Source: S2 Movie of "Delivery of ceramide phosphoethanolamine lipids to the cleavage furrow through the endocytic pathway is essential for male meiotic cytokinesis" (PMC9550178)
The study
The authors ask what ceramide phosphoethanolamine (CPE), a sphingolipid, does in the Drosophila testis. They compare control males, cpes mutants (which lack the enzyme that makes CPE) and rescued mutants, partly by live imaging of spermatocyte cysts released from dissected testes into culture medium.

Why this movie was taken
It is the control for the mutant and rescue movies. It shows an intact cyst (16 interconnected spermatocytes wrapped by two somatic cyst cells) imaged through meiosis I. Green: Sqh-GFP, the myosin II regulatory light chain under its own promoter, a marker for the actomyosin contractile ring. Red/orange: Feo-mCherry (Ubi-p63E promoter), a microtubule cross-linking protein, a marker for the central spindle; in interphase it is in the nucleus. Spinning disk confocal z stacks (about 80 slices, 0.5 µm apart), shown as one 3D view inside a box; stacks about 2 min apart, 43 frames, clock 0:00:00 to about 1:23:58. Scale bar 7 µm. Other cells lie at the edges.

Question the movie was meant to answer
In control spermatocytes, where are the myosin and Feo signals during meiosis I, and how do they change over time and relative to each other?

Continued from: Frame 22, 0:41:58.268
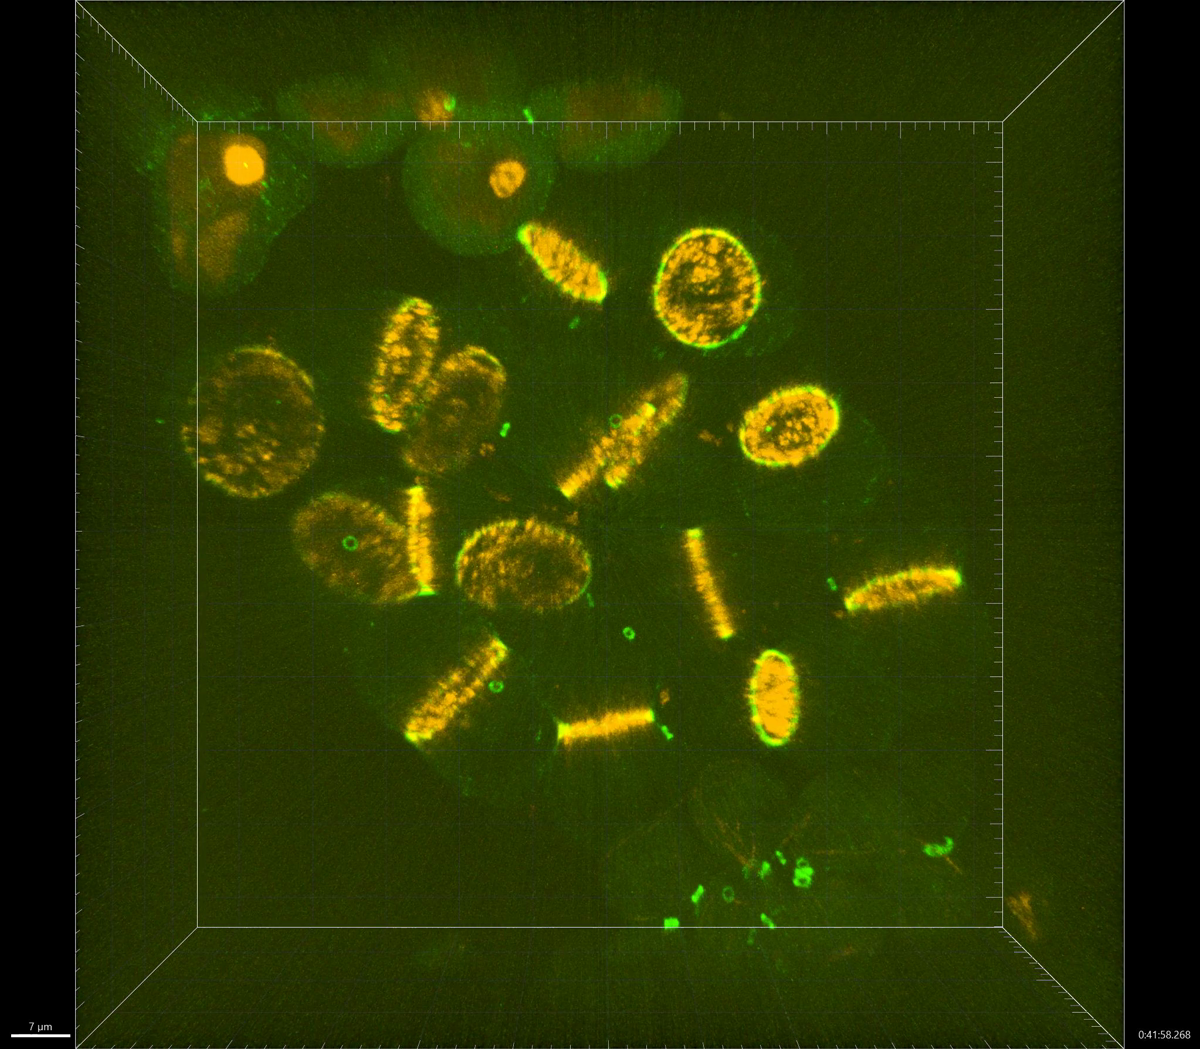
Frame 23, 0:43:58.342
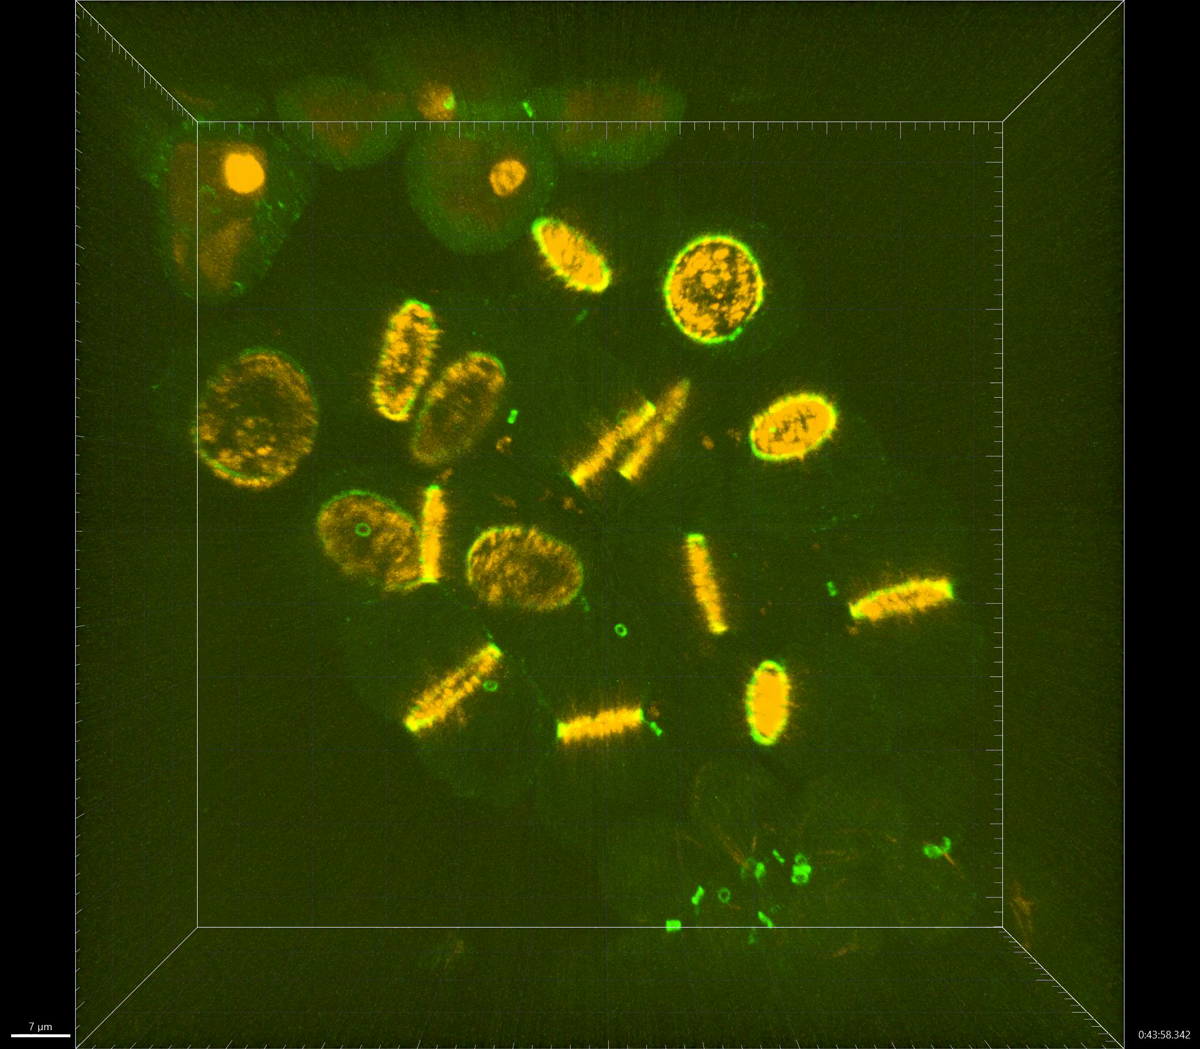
The rings keep closing at about the same pace, and the late flank has now caught up in rate, though not in size. The leader, its face-on sisters and most side-on bands lose roughly another 10% of their diameter in two minutes. The farthest cell, which had narrowed by only about 5%, now shrinks by nearly as much, and its late oval neighbour by slightly more. Constriction therefore seems to follow each cell's own start time, with late cells running the same programme.

Myosin II rims become more continuous on the late flank, although the farthest cell's is still thin, so these rings probably contract while still recruiting myosin.

Feo also grows denser inside the rings. In the face-on sister between the leader and the largest advanced ring, the sparse zone has largely filled in, while that larger ring keeps gaps. This again fits crowding by the furrow, but Feo brightness is near saturation, so added binding remains possible. Ring canals do not shrink.

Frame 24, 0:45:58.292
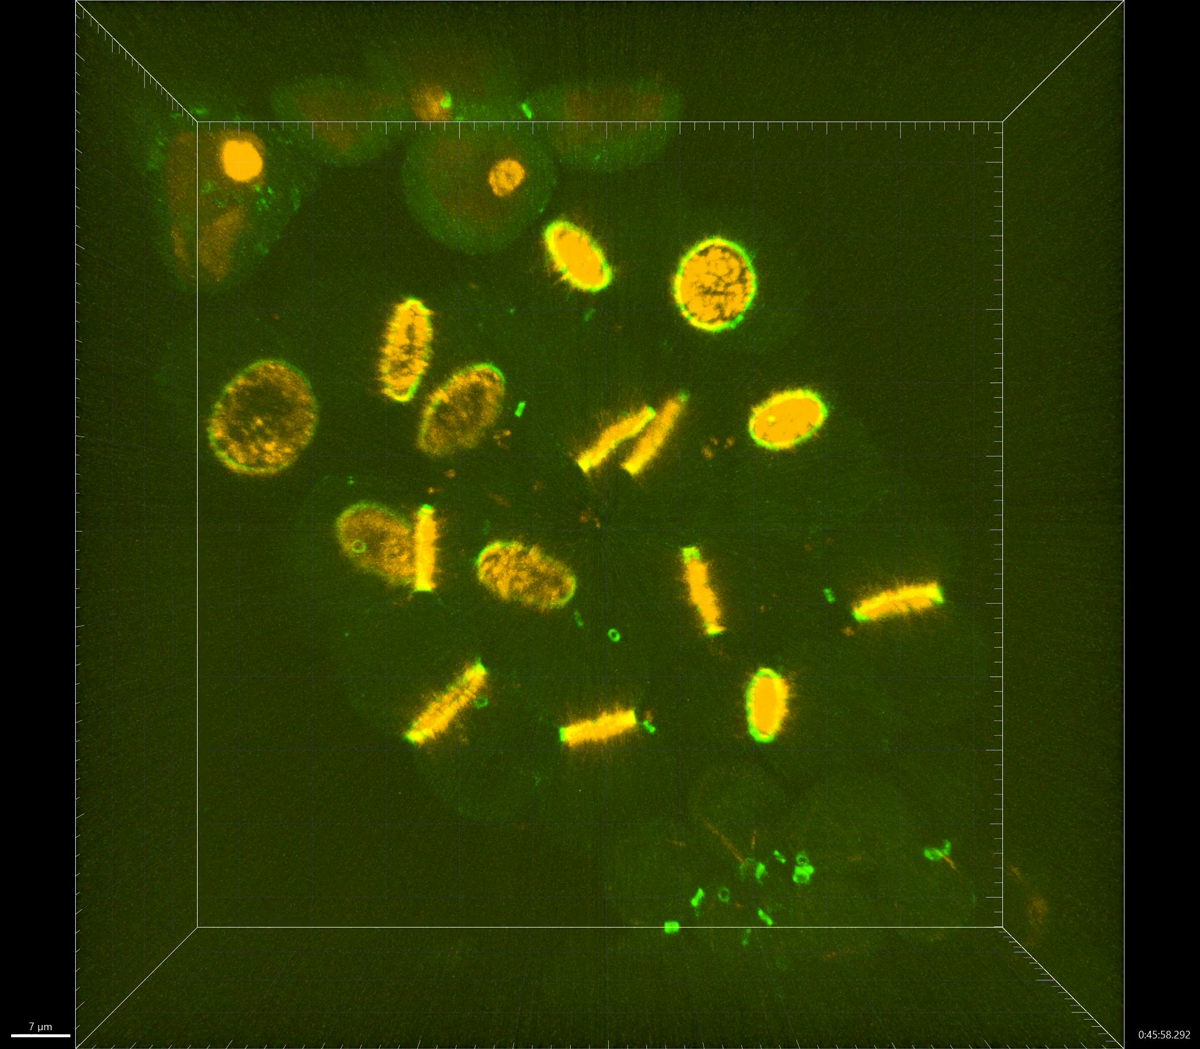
Constriction continues throughout the cyst, and the late cells now more than match the pace of the early ones. Most rings lose about 10–15% of their diameter in two minutes. The farthest cell and the largest advanced ring are near the top of that range, shrinking along both axes, so tilt alone is unlikely to explain it. In absolute terms the wide rings close by about 2 µm, but the leader and the bar beside it, now about 9 µm across, close by only about 1 µm. These sisters differ mainly in how far they have closed, so the likely reading is that a ring slows as it nears its end. In the worm zygote, by contrast, the rate stays nearly constant as the ring shrinks [PMC6063732].

The farthest cell's myosin II rim is now more continuous, strengthening the view that it was only delayed. Feo compacts alongside: the sister between the leader and the largest advanced ring is now almost solid, and the larger ring's gaps have narrowed to thin clefts. Feo packing thus follows ring size, supporting crowding by the furrow. Myosin remains just outside Feo, with no ring detaching from its central spindle, and the ring canals stay the same size.

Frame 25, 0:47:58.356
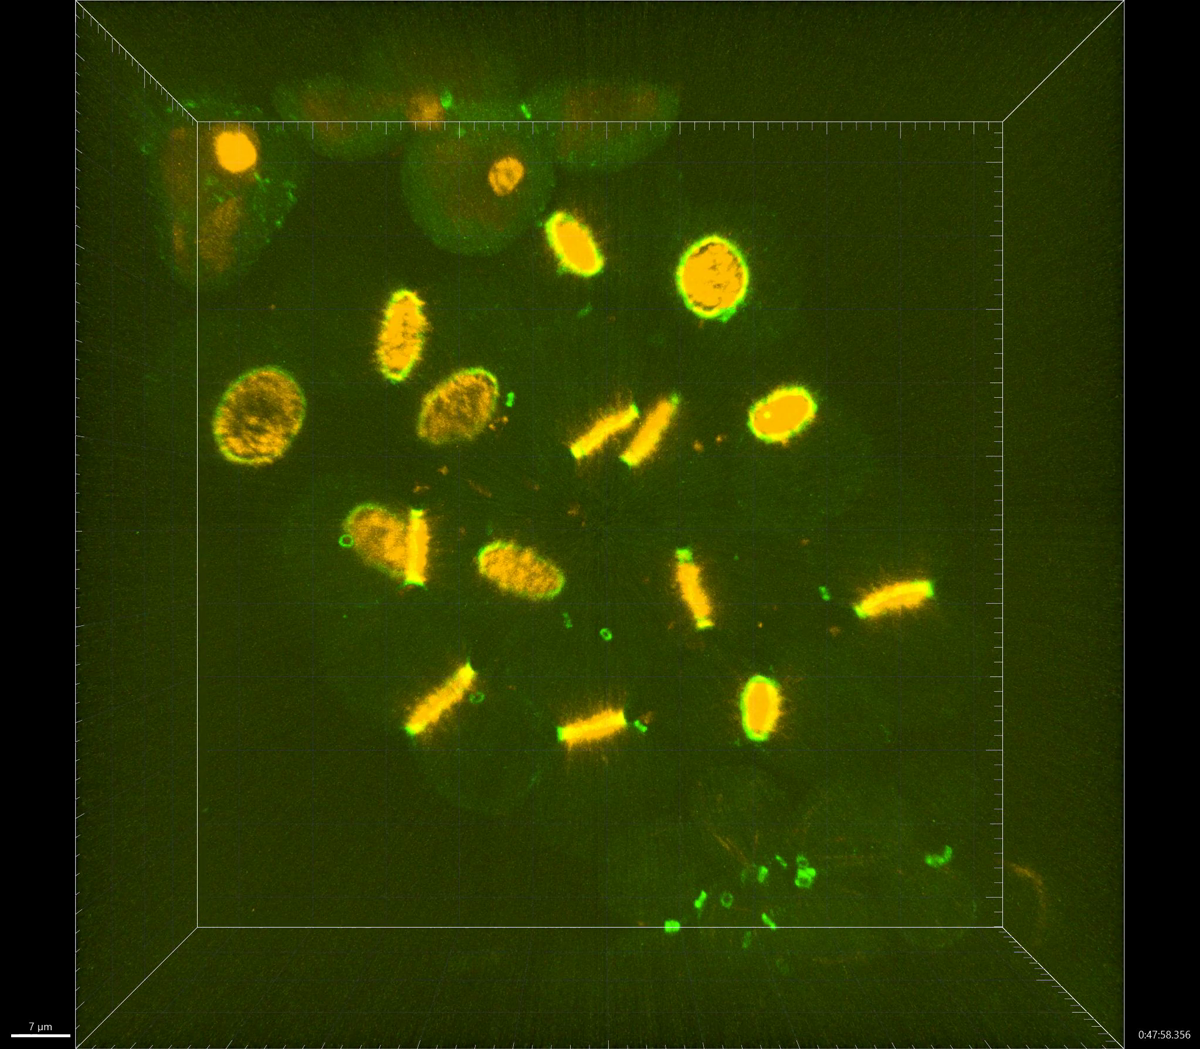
The rings keep closing throughout the cyst, most losing another 8–15% of their diameter in two minutes. The farthest cell again shrinks fastest, about 15% along both axes. In absolute terms it closes by roughly 2 µm, against about 1 µm or less for the leader. The late cells are therefore still narrowing the gap.

The contrast fits each ring slowing as it becomes small. The packed central spindle may resist compression in the advanced cells, or ring composition may change as they close; neither is tested here.

Feo continues to crowd inward. The largest advanced ring's clefts have mostly closed, leaving slits mainly near its rim, and the farthest cell's interior is filling in. Myosin II stays as a rim just outside Feo and has thickened around that largest ring, as expected if myosin is concentrated into a shorter circumference, though recruitment could contribute. Ring canals still do not constrict.

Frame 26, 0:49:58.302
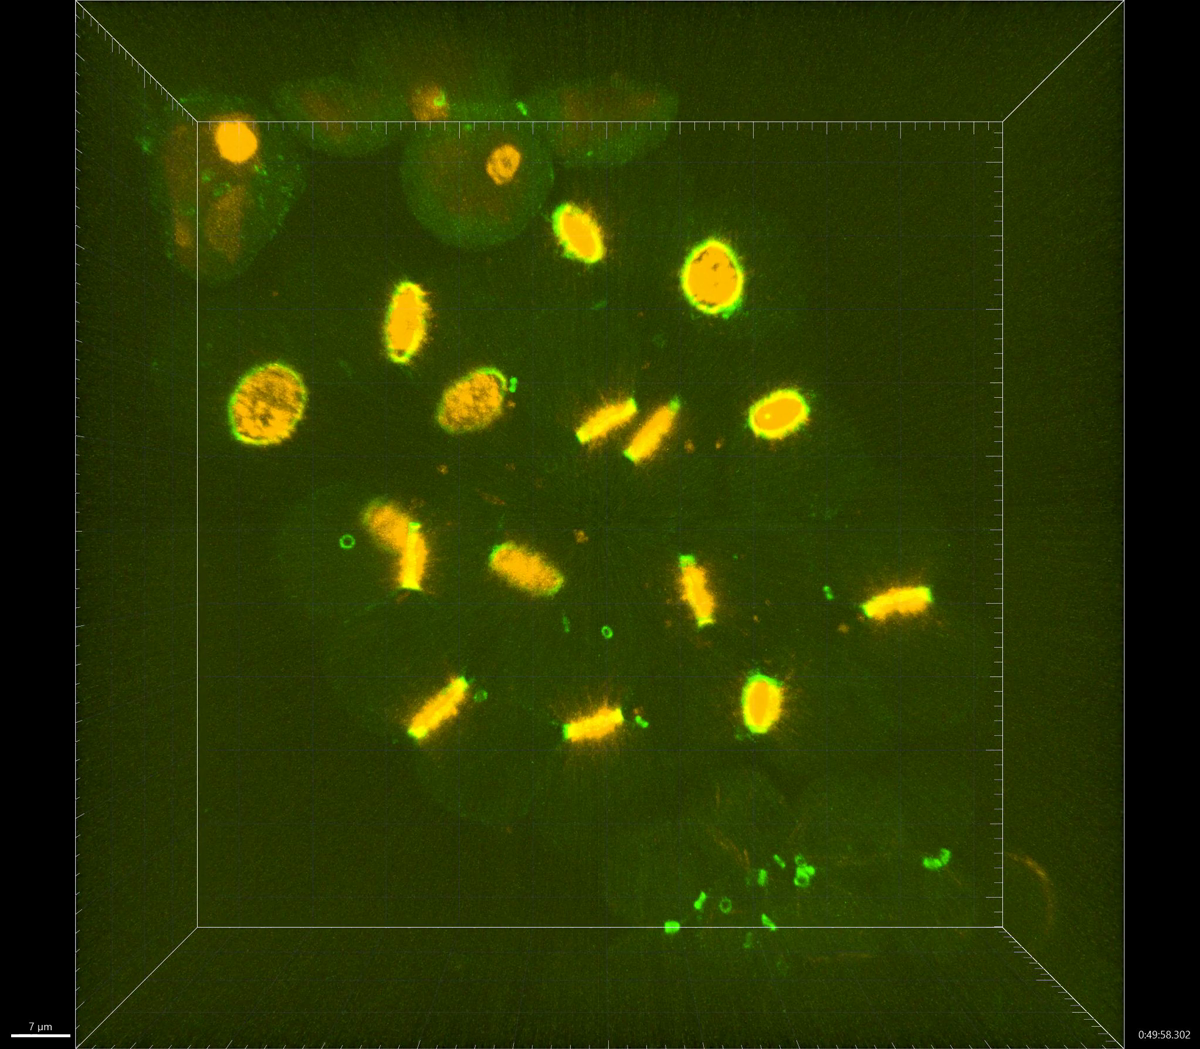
Constriction continues through the whole cyst, and the late cell still closes fastest: the farthest ring loses about 15% along both axes, or 1.5–2 µm, while the leader, the largest advanced ring and the side-on bands mostly lose about 10%. The late cells are therefore still narrowing the gap.

Feo continues to pack inward in order of ring size. The farthest cell's sparse centre fills further, and the largest advanced ring keeps only a few slits near its rim. Side-on bands shorten across the cell without thinning along the spindle axis, and fine Feo fibres fringe both faces, so the furrow is probably gathering a central spindle whose microtubules extend beyond the dense midzone.

Myosin II still tracks the Feo edge, thickening on part of the farthest rim, although slight gaps separate the two at one end of a few oval rings. Beside one late cell, a ring canal keeps its size while that cell's Feo retreats from it, confirming that the old canals do not join the constriction.

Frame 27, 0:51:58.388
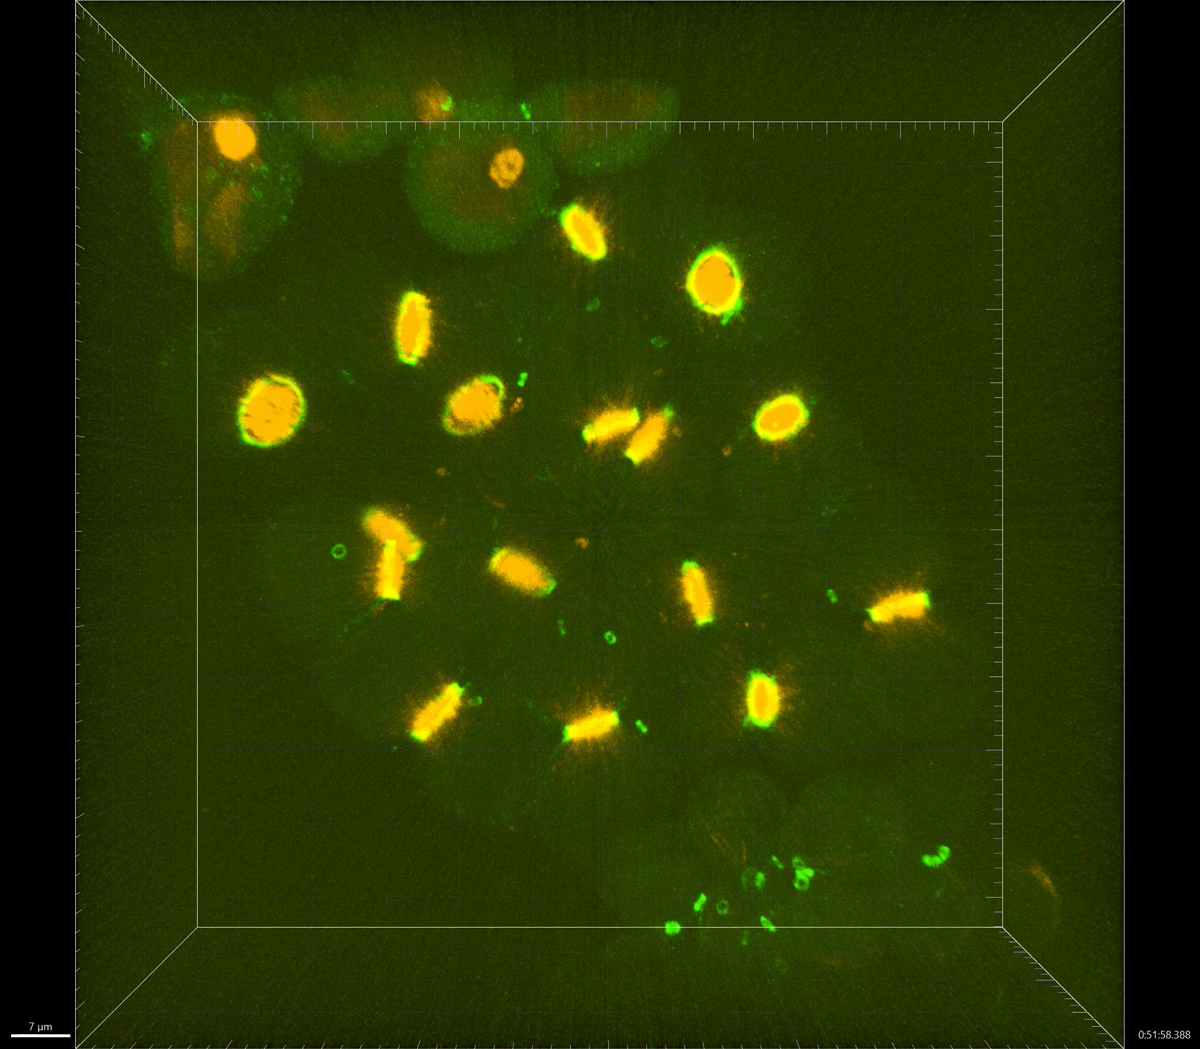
The rings keep closing across the cyst, and the farthest cell begins to slow: it loses about 1.2 µm, down from almost 2 µm in the previous two minutes. That is still roughly 12–15% of its diameter, at the upper end of its sisters' 8–14%, so its lead in rate has narrowed but not gone. Its slowing comes as its Feo packs together, the sparse centre now reduced to a few thin slits. That fits the central spindle resisting compression, although one two-minute interval cannot show cause.

Fine Feo fibres now project farther and more densely from both faces of many bands. Feo has probably bound more microtubule outside the compact midzone, or the furrow has gathered existing fibres into denser bundles; brighter signal could also make faint fibres easier to see.

In the late oval cell, a myosin II crescent stands clear of the Feo at one end, and the farthest cell has a thinner gap. Ring and central spindle therefore close together without touching everywhere, so direct contact around the whole rim is probably not needed for constriction. Ring canals remain unconstricted.

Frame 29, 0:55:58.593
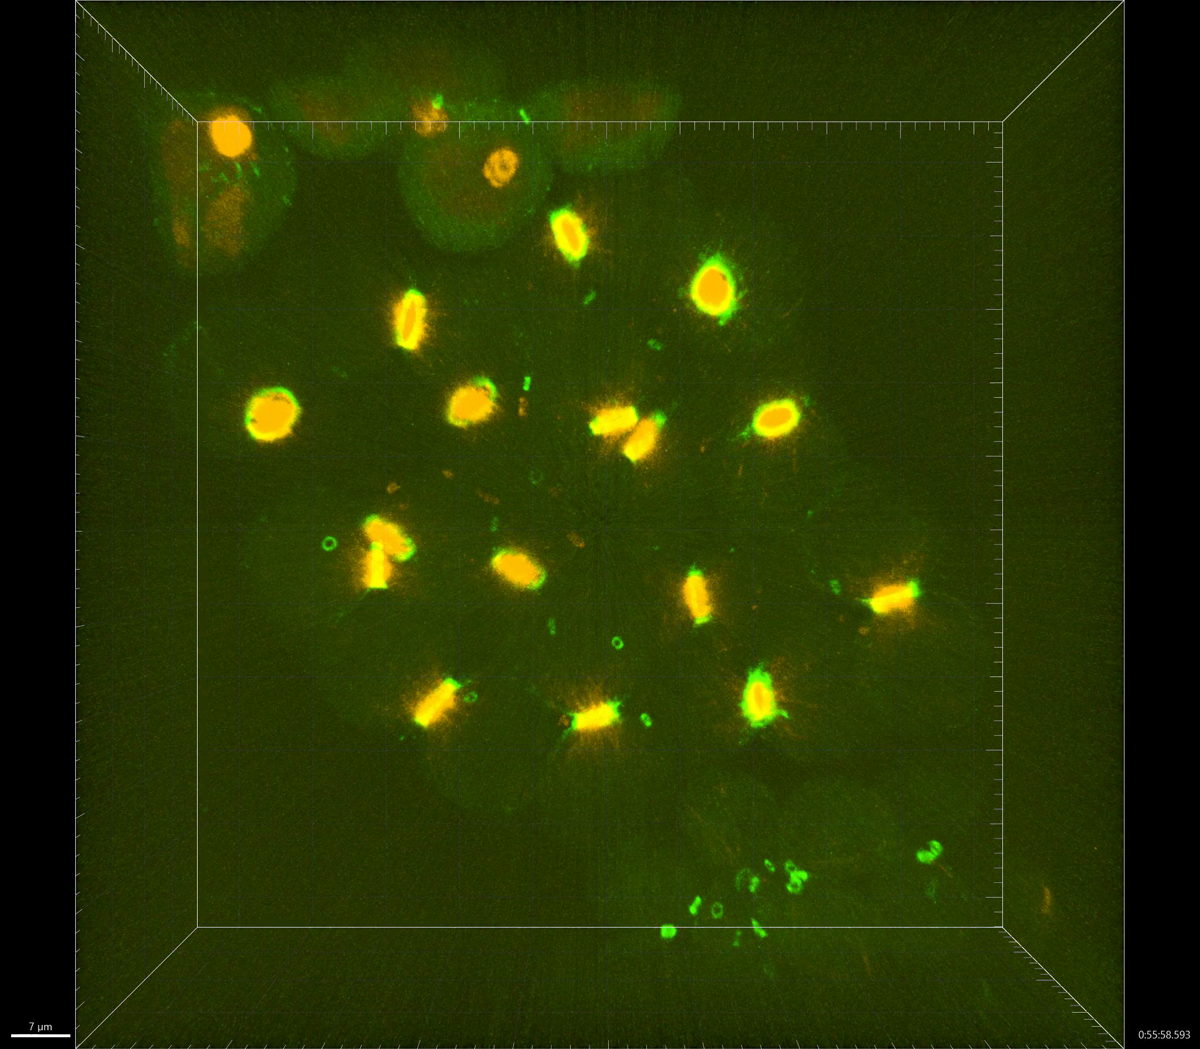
Constriction continues, but the advanced cells are slowing while the late one keeps going. Most side-on bands lose about 10–15% of their length over these four minutes, roughly half their earlier rate. The farthest cell loses about 20%, from about 8.5 to 6.5 µm, so it is still closing the size gap. Its Feo is now nearly a solid disc, yet it has not clearly slowed further, which weakens my suggestion that Feo packing alone slows constriction. Proximity to final ring size is another possibility.

In the leader and the largest advanced ring, myosin II thickens and becomes ragged, with tufts projecting outward while the Feo core shrinks inside. As the rings tighten, they probably leave or shed some myosin along the ingressed membrane; furrow-membrane folding could look similar. Elsewhere myosin stays at the Feo edge, and the late oval cell's gap narrows without fully closing. Feo fibres still fringe the bands, and ring canals keep their size.

